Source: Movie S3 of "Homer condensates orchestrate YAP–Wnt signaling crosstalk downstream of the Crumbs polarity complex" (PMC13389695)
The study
The authors work with cultured epithelial and cancer cell lines. They ask where Homer proteins sit in cells, which partners they have, and how they relate to YAP and Wnt signalling. One protein studied is FRYL (Furry-like), a scaffolding protein for NDR kinases.

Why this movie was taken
To follow both proteins together in living cells. Human 293T cells were co-transfected to overexpress GFP-FRYL (green) and mCherry-Homer3 (red); both are tagged full proteins, not activity sensors. No osmotic or drug treatment is mentioned for this movie. Three panels show the same field: left, merge (overlap looks yellow to orange); middle, GFP-FRYL; right, mCherry-Homer3. No marker for the nucleus or the cell membrane is described. The printed clock runs from 00:00 to 02:55 over 36 frames; its units are not stated (the large change in cell shape suggests hours:minutes). Scale bar 5 µm.

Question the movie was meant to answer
How are FRYL and Homer3 distributed in a living cell, how do their signals relate to each other, and does this change over time?

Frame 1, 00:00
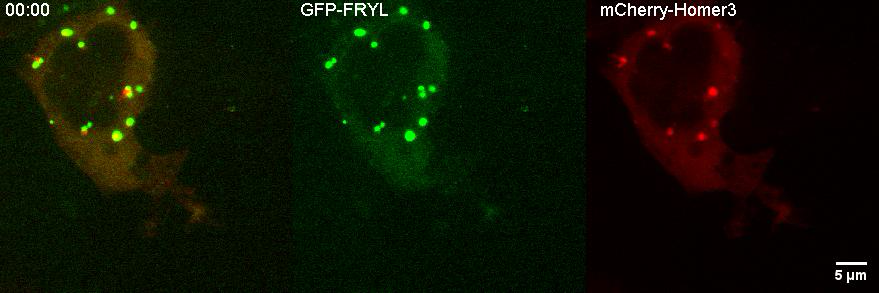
This 293T cell is making two scaffolding proteins in excess. From other work, Homer3 binds proline-rich partners through its EVH1 domain and self-assembles through its coiled coil, so it can cross-link complexes. FRYL is a very large Furry-family protein; its relatives hold and help activate NDR kinases, which act in Hippo-related signalling and cell shape control. The movie asks whether the two proteins share structures in a living cell and whether that sharing lasts as the cell changes.

At the start, FRYL is split between a weak cytosolic pool and about a dozen compact bodies, up to 1-2 µm across, scattered through the cytoplasm and around a large region poor in both proteins, probably the nucleus. Homer3 has a more prominent diffuse pool, which fills the cytoplasm and extends into a thin, branched protrusion where FRYL is faint. Homer3 is also concentrated at several FRYL bodies, but unevenly: some bodies are rich in it, others have little. The two proteins therefore already share some sites, though this does not prove direct binding, and small offsets could come from movement between exposures.

The bodies might be protein condensates, overexpression aggregates or vesicle-associated clusters; their behaviour over time, such as fusion or exchange, may help separate these.

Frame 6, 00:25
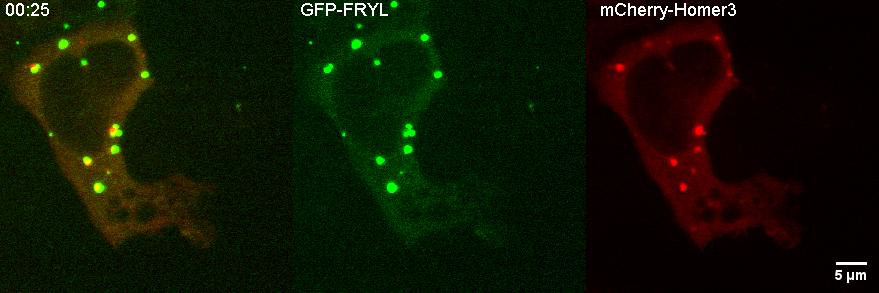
The cell is turning its thin, branched process into a broad lamella, probably through actin-driven spreading. Soluble Homer3, and FRYL more weakly, fill this extension. Round areas excluding both, a few already present near its base at 00:00, multiply in it by 00:15-00:25; these could be vacuoles, macropinosomes or gaps in the thin sheet. The nuclear region also changes shape as the cell body is pulled toward the lamella. One FRYL body with Homer3 stays at the tip of an indentation in its rear side, so cytoplasm probably dents the nucleus there.

FRYL bodies are carried along but stay discrete, and none of the large ones enters the outer lamella. The largest moves away from the nucleus toward the lamella's base. Two small bodies below the nucleus become one by 00:10, which is rounder by 00:25; this suggests fusion, though close stacking is possible.

Homer3 stays beside that body from 00:10 to 00:20, then overlaps it more. Along the opposite nuclear edge, it remains concentrated within a FRYL cluster. Such persistence makes movement between exposures a weaker explanation for these offsets, and favours adjoining Homer3-rich and FRYL-rich domains over uniform mixing.

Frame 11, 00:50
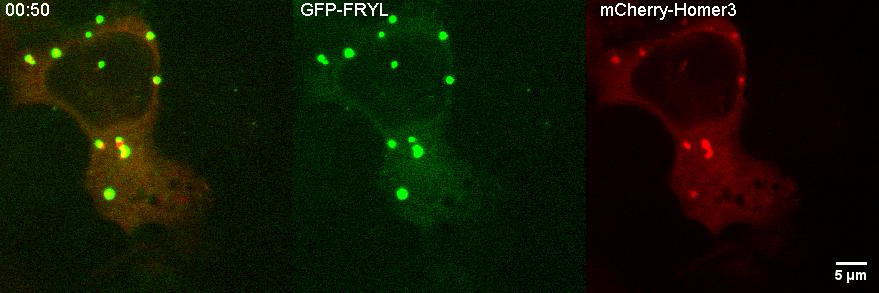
The cell is pulling itself into two lobes: a nucleus-containing body and a fuller lamella, joined by a neck. The ragged outer process withdraws by 00:40, then the side margin below the nucleus retracts abruptly by 00:45, probably through adhesion release and actomyosin contraction. Both soluble pools look stronger in the lamella and its clear gaps shrink, as expected if the sheet thickens. The nuclear region loses its deep indentation and rounds up. The FRYL body from the indentation's tip now looks enclosed by it, with a short Homer3 streak alongside, so this body may lie in a cytoplasmic pocket, or above or below the nucleus.

The reshaping gathers FRYL bodies from the nuclear edge into the neck, where they appear to fuse. Two merge into a rounder body by 00:40, which touches a third. By 00:45 these form one mass about 1.5 times longer than wide, and by 00:50 it has shortened to about 1.3. Its relaxation favours slow, viscous fusion, though projection could contribute. A smaller FRYL body stays separate. Homer3 foci touch at 00:45 and form one bent domain by 00:50, linking this small body to the fused mass.

The largest FRYL body, in the lamella, stays round while Homer3 occupies only a small, off-centre part of it, so the two proteins' association remains unequal between bodies.

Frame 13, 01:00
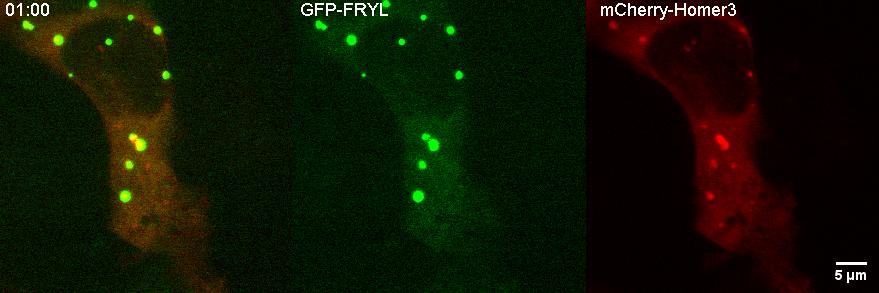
The cell is stretching into a column rather than pinching apart: the lamella narrows, the neck blends into it, and the margin beside the nucleus becomes a smooth, taut arc. The nuclear region tapers toward the column, probably under cytoskeletal tension. A thin process carrying mainly soluble Homer3 grows from the lamella's far end by 00:55 and widens by 01:00.

In the column, the fused FRYL mass is now a compact, nearly round lobe, and the bent Homer3 domain shortens into a straighter rod. Both suggest slow relaxation of viscous or gel-like material, though rotation could contribute. The small FRYL lobe stays distinct, joined to the large one by Homer3, so not every FRYL contact ends in fusion. A neighbouring FRYL body moves away toward the lamella, and its Homer3 dims by 01:00, through loss or defocus.

Homer3 and FRYL can also part. At the FRYL body enclosed by the nuclear outline, most of the Homer3 streak becomes a separate focus, about 3 µm away at 00:55 and 2 µm at 01:00, leaving little Homer3 on the body. Another small Homer3 focus in the column lacks detectable FRYL, so Homer3 can probably cluster alone.

Near the nucleus, FRYL bodies draw close at 00:55 and separate again; proximity alone does not ensure fusion.

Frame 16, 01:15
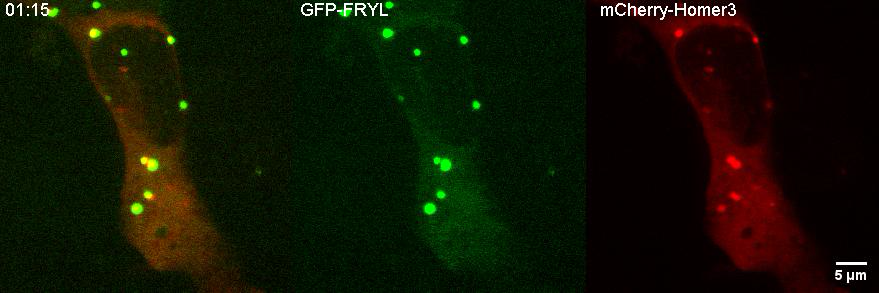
The cell is turning its lobed column into a streamlined spindle, and the nucleus is being drawn into it. The ragged side of the lamella smooths away by 01:10 while the process at its end broadens out of view. The nuclear region lengthens and narrows, its leading end advancing more than its rear, consistent with traction pulling ahead or cortical squeezing.

Despite this tension, the column's FRYL doublet keeps its two lobes. FRYL shows a clear gap at 01:05 while Homer3 occupies the junction throughout, as expected if Homer3-rich material holds the lobes together without mixing them. The two FRYL bodies beyond it move closer but stay separate.

The body whose Homer3 dimmed has strong Homer3 again: beside it at 01:05, over it at 01:10, then on the opposite side. Permanent loss now looks less likely; rotation through focus, or contact with a mobile Homer3 focus, fits better. The FRYL body within the nuclear outline keeps a weak Homer3 spot, while the Homer3 focus that left it stays FRYL-poor and lies nearly 3 µm away by 01:15. The small FRYL body at the nuclear edge fades, probably from defocus.

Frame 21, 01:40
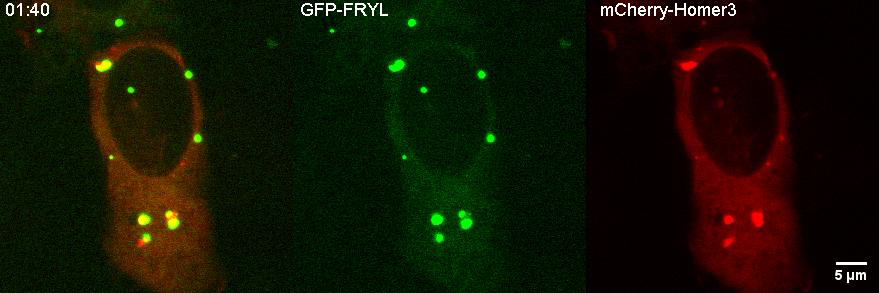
The cell is letting its stretched shape relax as its rear is drawn in. The rear extension withdraws toward the nucleus, the column broadens, and the tapered nuclear region becomes a smooth oval by 01:40. This suggests that the earlier nuclear deformation was largely elastic, imposed by cytoskeletal tension or confinement, although a focus shift may sharpen the outline.

The withdrawing rear probably brings two FRYL bodies together. They are close at 01:30, touch at 01:35 and form one bean-shaped mass at 01:40, while their separate Homer3 foci become a continuous domain along one side. Full mixing is not shown. In contrast, the column's doublet turns without losing its lobes, and a small third FRYL lobe resolves beside its Homer3-rich junction from 01:30. The neighbouring small body swings around the largest one, nearly touches it, then separates, its Homer3 cap projecting outward.

The soluble pools are drifting apart: the FRYL-to-Homer3 signal ratio in the cytoplasm is now about half its starting value, because Homer3 rose earlier and FRYL is falling. Thickness alone cannot do this; GFP bleaching, continued mCherry-Homer3 production or FRYL capture by bodies could. The largest body's Homer3 also brightens, but so does its surroundings, so selective recruitment is not shown. The FRYL-poor Homer3 focus in the nuclear outline reaches about 4 µm from its former partner, then comes back to about 2 µm.

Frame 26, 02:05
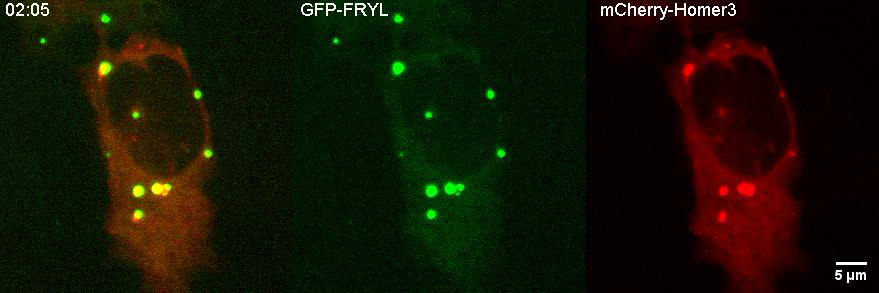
The cell is becoming active at both ends again. Its rear margin roughens from 01:55 and sends a thin, Homer3-containing process outward by 02:05, while the column develops ragged side points. Renewed protrusion and uneven adhesion probably drive this. A sharp notch enters the rear of the nuclear region at 02:05, so its smooth oval shape did not last.

The recently joined FRYL mass at the rear nuclear edge rounds up steadily, from about 1.6 times longer than wide at 01:40 to 1.1 at 02:05. Its projected area is about a quarter smaller than the two separate bodies' at 01:30, close to that expected if two spheres merge without losing volume. This strengthens the case for true fusion of viscous, liquid-like material, though rotation could contribute. Homer3 also compacts but stays to one side.

The FRYL-poor Homer3 focus within the nuclear outline closes on its former FRYL partner: about 2 µm away at 01:45, just over 1 µm at 01:50-01:55, and in contact by 02:00. The body's Homer3 signal is clearly stronger at 02:05, so the two proteins probably re-associate, although crossing at different depths is possible.

The column's doublet moves up to the nuclear edge yet remains lobed, with Homer3 spanning the larger lobe and junction. The small neighbouring body closely approaches the largest at 01:45, then separates. Bodies therefore differ in their readiness to fuse, perhaps through composition, surface properties or ageing.

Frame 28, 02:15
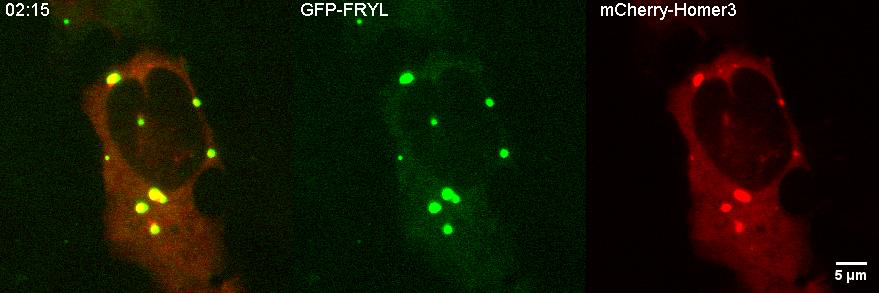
The cell is withdrawing its rear process while spreading at the opposite end: the process has gone by 02:10, and the far column widens by 02:15. Beside the nucleus, a rounded bay deepens in the margin, with a short spike at its edge. This could be cortex pulled taut between adhesions, or pressure from an unlabelled neighbour.

The rear notch in the nuclear region persists as a narrow cleft. A faint Homer3 streak runs in roughly the same line, through the FRYL body that seems to lie inside the nucleus. That body may therefore sit in a cytoplasm-filled nuclear fold, although a position above or below the nucleus remains possible.

The joined FRYL mass at the rear is oval again, so its earlier roundness was probably partly an end-on view, which weakens that evidence for liquid fusion. The column's doublet turns and looks compact at 02:10, but shows two lobes again at 02:15, still bridged by Homer3. The small neighbour's Homer3 cap swings from the far side to the nucleus-facing side, then back into overlap, consistent with tumbling.

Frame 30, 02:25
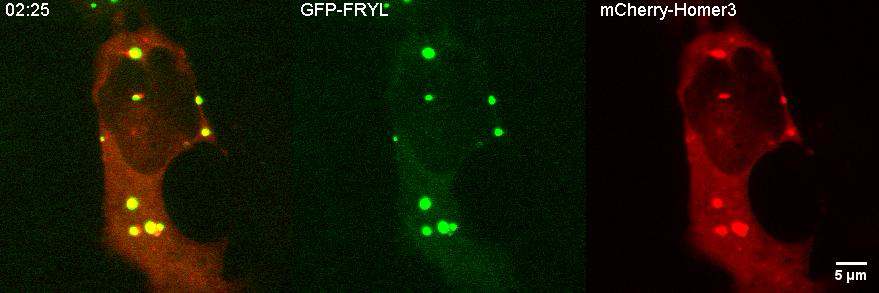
The cell is being narrowed from one side. The rounded bay beside the nucleus roughly doubles in height, from about 8 to 16 µm, leaving a bridge of cytoplasm between nucleus and far column. The nearby nuclear edge flattens, and its leading end tapers. A smooth, growing arc fits contractile cortex spanning fixed adhesions, or an unlabelled round neighbour pressing in; nuclear flattening is compatible with either.

This deformation shifts the FRYL bodies. Two along the bay-side nuclear edge draw closer as the margin's cusp moves rearward, but remain separate. The column's doublet moves away from the nucleus. It looks like one oval at 02:20, then shows separate FRYL lobes at 02:25 against a continuous Homer3 domain, so the oval was probably a changed view. The joined mass at the rear is compact again by 02:25, so its renewed oval shape was not a return to two bodies.

The Homer3 streak at the apparently intranuclear FRYL body brightens into a compact rod that turns from along to across the cell's axis. Its earlier alignment with the nuclear cleft is therefore weak evidence for a fold. This body did begin at the tip of a nuclear indentation, however, so a cytoplasmic pocket, or a place above or below the nucleus, remains more likely than the nuclear interior.

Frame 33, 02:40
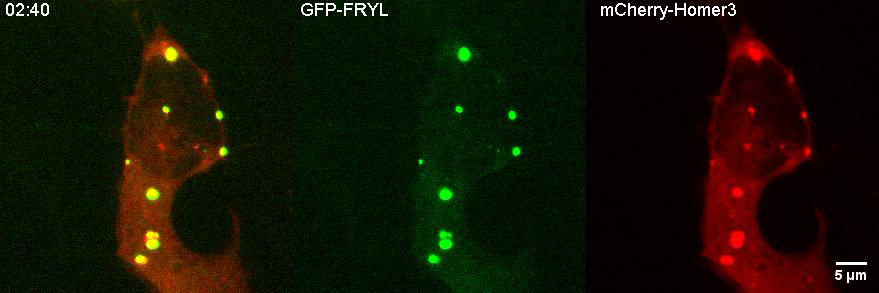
The cell is drawing its rear to a point while growing around the bay. Rear cytoplasm thins to a narrow rim, except at the tip, and the nuclear region becomes a teardrop with only shallow notches left where its rear cleft was, probably under cortical tension. A thin, Homer3-containing process from the far column, faint at 02:30 and clear by 02:35, curves around the bay's outer side. This favours an unlabelled round neighbour over free contractile cortex, although no neighbour is directly seen.

The FRYL bodies still meet without necessarily fusing. At 02:30 the doublet and its small neighbour touch, with nearly continuous Homer3, but are distinct by 02:35. At 02:40 a single body of similar size lies on the doublet's far side, so the neighbour has probably slipped past. The doublet remains lobed. The two bay-side bodies approach until 02:35, then part. In contrast, the mass formed from two bodies at the rear stays single and nearly round, which again favours fusion there.

Homer3 at the apparently intranuclear body turns progressively from across to along the cell axis, then looks bent, supporting tumbling of an asymmetric assembly. Small Homer3 foci with little FRYL sharpen nearby, through clustering or a focus shift.

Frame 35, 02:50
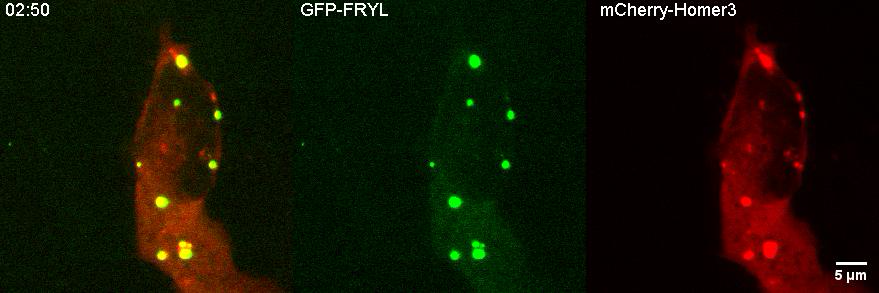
The cell is refilling the bay beside its nucleus. By 02:45 the bay has shrunk from about 9.5 to 6 µm wide and lost its smooth roundness; by 02:50 only a shallow concavity remains, and the curved process has been absorbed into a broad column. The stronger soluble Homer3 and FRYL signals there suggest a thicker cytoplasm. An unlabelled neighbour may have moved off or changed shape, but release of local cortical tension fits too, so the earlier preference for a neighbour remains unproven. The nuclear edge that faced the bay bulges toward the column, consistent with relief of local compression.

The FRYL bodies follow this reshaping without visible fusion. The two on the bay-side nuclear edge move farther apart. The column's doublet and its neighbour nearly touch at 02:45, then part, while continuous Homer3 still spans the doublet's FRYL lobes. At the rear, Homer3 stretches beyond its FRYL body toward the cell tip, so the two remain linked but not co-extensive. Homer3 at the apparently intranuclear body dims, through rotation, defocus or loss.

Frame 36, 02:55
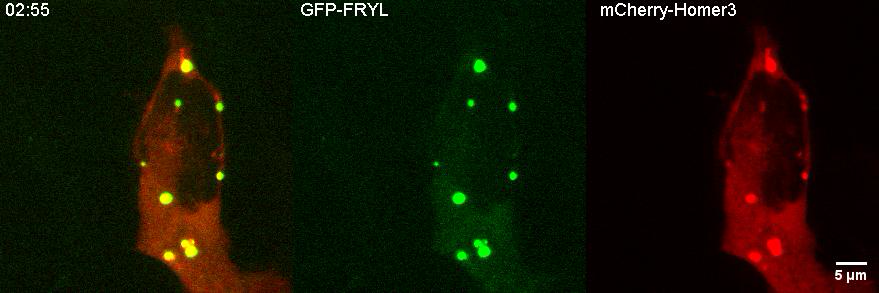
The cell has finished filling the bay beside its nucleus: soluble Homer3 and weaker FRYL now run along a nearly straight margin there. The nuclear region's leading edge looks lobed against this cytoplasm, so release of compression has not simply restored a smooth oval.

As this side extends, its two FRYL bodies move from about 8 to 11 µm apart, probably carried by the changing nuclear edge and cortex. The column's doublet turns but keeps distinct FRYL lobes under one continuous Homer3 domain, and its neighbour stays separate. At the rear, Homer3 that reached toward the tip becomes more compact beside its FRYL body, through shape recovery or rotation.

Over the movie, FRYL and Homer3 share mobile, long-lived bodies, but in unequal amounts and often as adjoining domains. Some FRYL bodies fuse into masses that stay compact; others meet and part. The soluble pools diverge: Homer3 signal is about 1.7 times its starting level and FRYL about 40% lower, through bleaching, new synthesis or, less certainly, uptake into bodies. Viscous or gel-like co-assemblies fit best, although overexpression may promote them, and neither direct binding nor signalling activity is tested here.

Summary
This 293T cell concentrates overexpressed FRYL in compact bodies and leaves a weak cytosolic pool. Homer3 fills the cytoplasm and also gathers at many of these bodies. From other work, Homer proteins bind proline-rich partners and form tetramers (PMC11237882), so Homer3 could cross-link FRYL-containing material; the movie does not test this.

The cell spreads a lamella (00:00-00:25), draws into a column (00:50-01:15), relaxes (by 01:40), then narrows around a rounded bay (02:15-02:40) that refills by 02:55. Actomyosin tension and changing adhesion probably drive this, and the presumed nucleus deforms with it. The bodies are carried along but persist.

Some FRYL bodies appear to fuse. Three join in the neck (00:35-00:50) into one mass that becomes nearly round by 00:55-01:05. Two join at the rear (01:30-01:40); the product rounds by 02:05 and, after an oval phase, stays compact to the end. Others touch and part, and one small FRYL lobe stays distinct, held to the neck's fused mass by Homer3. Viscous or gel-like co-assemblies fit best, but aggregates or clustered vesicles remain possible.

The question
Largely answered for distribution. FRYL is mainly punctate, whereas Homer3 is both diffuse and punctate. They share many bodies throughout, but in unequal amounts and often as adjoining domains (00:00, 01:00, 02:25, 02:55). A few Homer3 foci lack detectable FRYL (01:00, 01:15).

The relation changes in two ways. Locally, bodies move, rotate and fuse, and at one body most Homer3 leaves (00:55) and later returns (about 02:00). Across the cytoplasm, soluble Homer3 signal rises about 1.7-fold while FRYL falls about 40%, so their ratio drops to roughly a third. Bleaching, new synthesis and uptake into bodies cannot be separated. Homer3 at the largest body brightens, but not relative to its surroundings, so greater recruitment is not shown. One strongly expressing cell, without membrane or nuclear markers, cannot establish direct binding, endogenous location or effects on YAP or Wnt.

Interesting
1. Homer3 spans the FRYL doublet while its lobes stay distinct (00:50-02:55). Homer3 may glue FRYL-rich domains without mixing them. Confidence: moderate for the arrangement, low for the role. Test with super-resolution imaging, photobleaching of each protein, and Homer3 mutants lacking EVH1 binding or coiled-coil assembly.

2. Only some contacts lead to fusion (00:35-00:50 and 01:30-02:05 versus 02:30-02:40). Composition, ageing or a membrane surface might set readiness to fuse. Confidence: fairly high that some fuse, since the products round up and stay compact; low for the cause. Test with fast volumetric imaging, membrane markers and correlative electron microscopy.

3. A FRYL body seems to lie inside the presumed nucleus, and exchanges a Homer3 focus there (00:35-02:55). It starts at the tip of a nuclear indentation (00:00-00:25), so a cytoplasmic pocket, or a position above or below, is more likely. Confidence: low for nuclear location, moderate for the separation and return. Test with DNA and lamin markers in three dimensions, then repeat with endogenously tagged proteins.

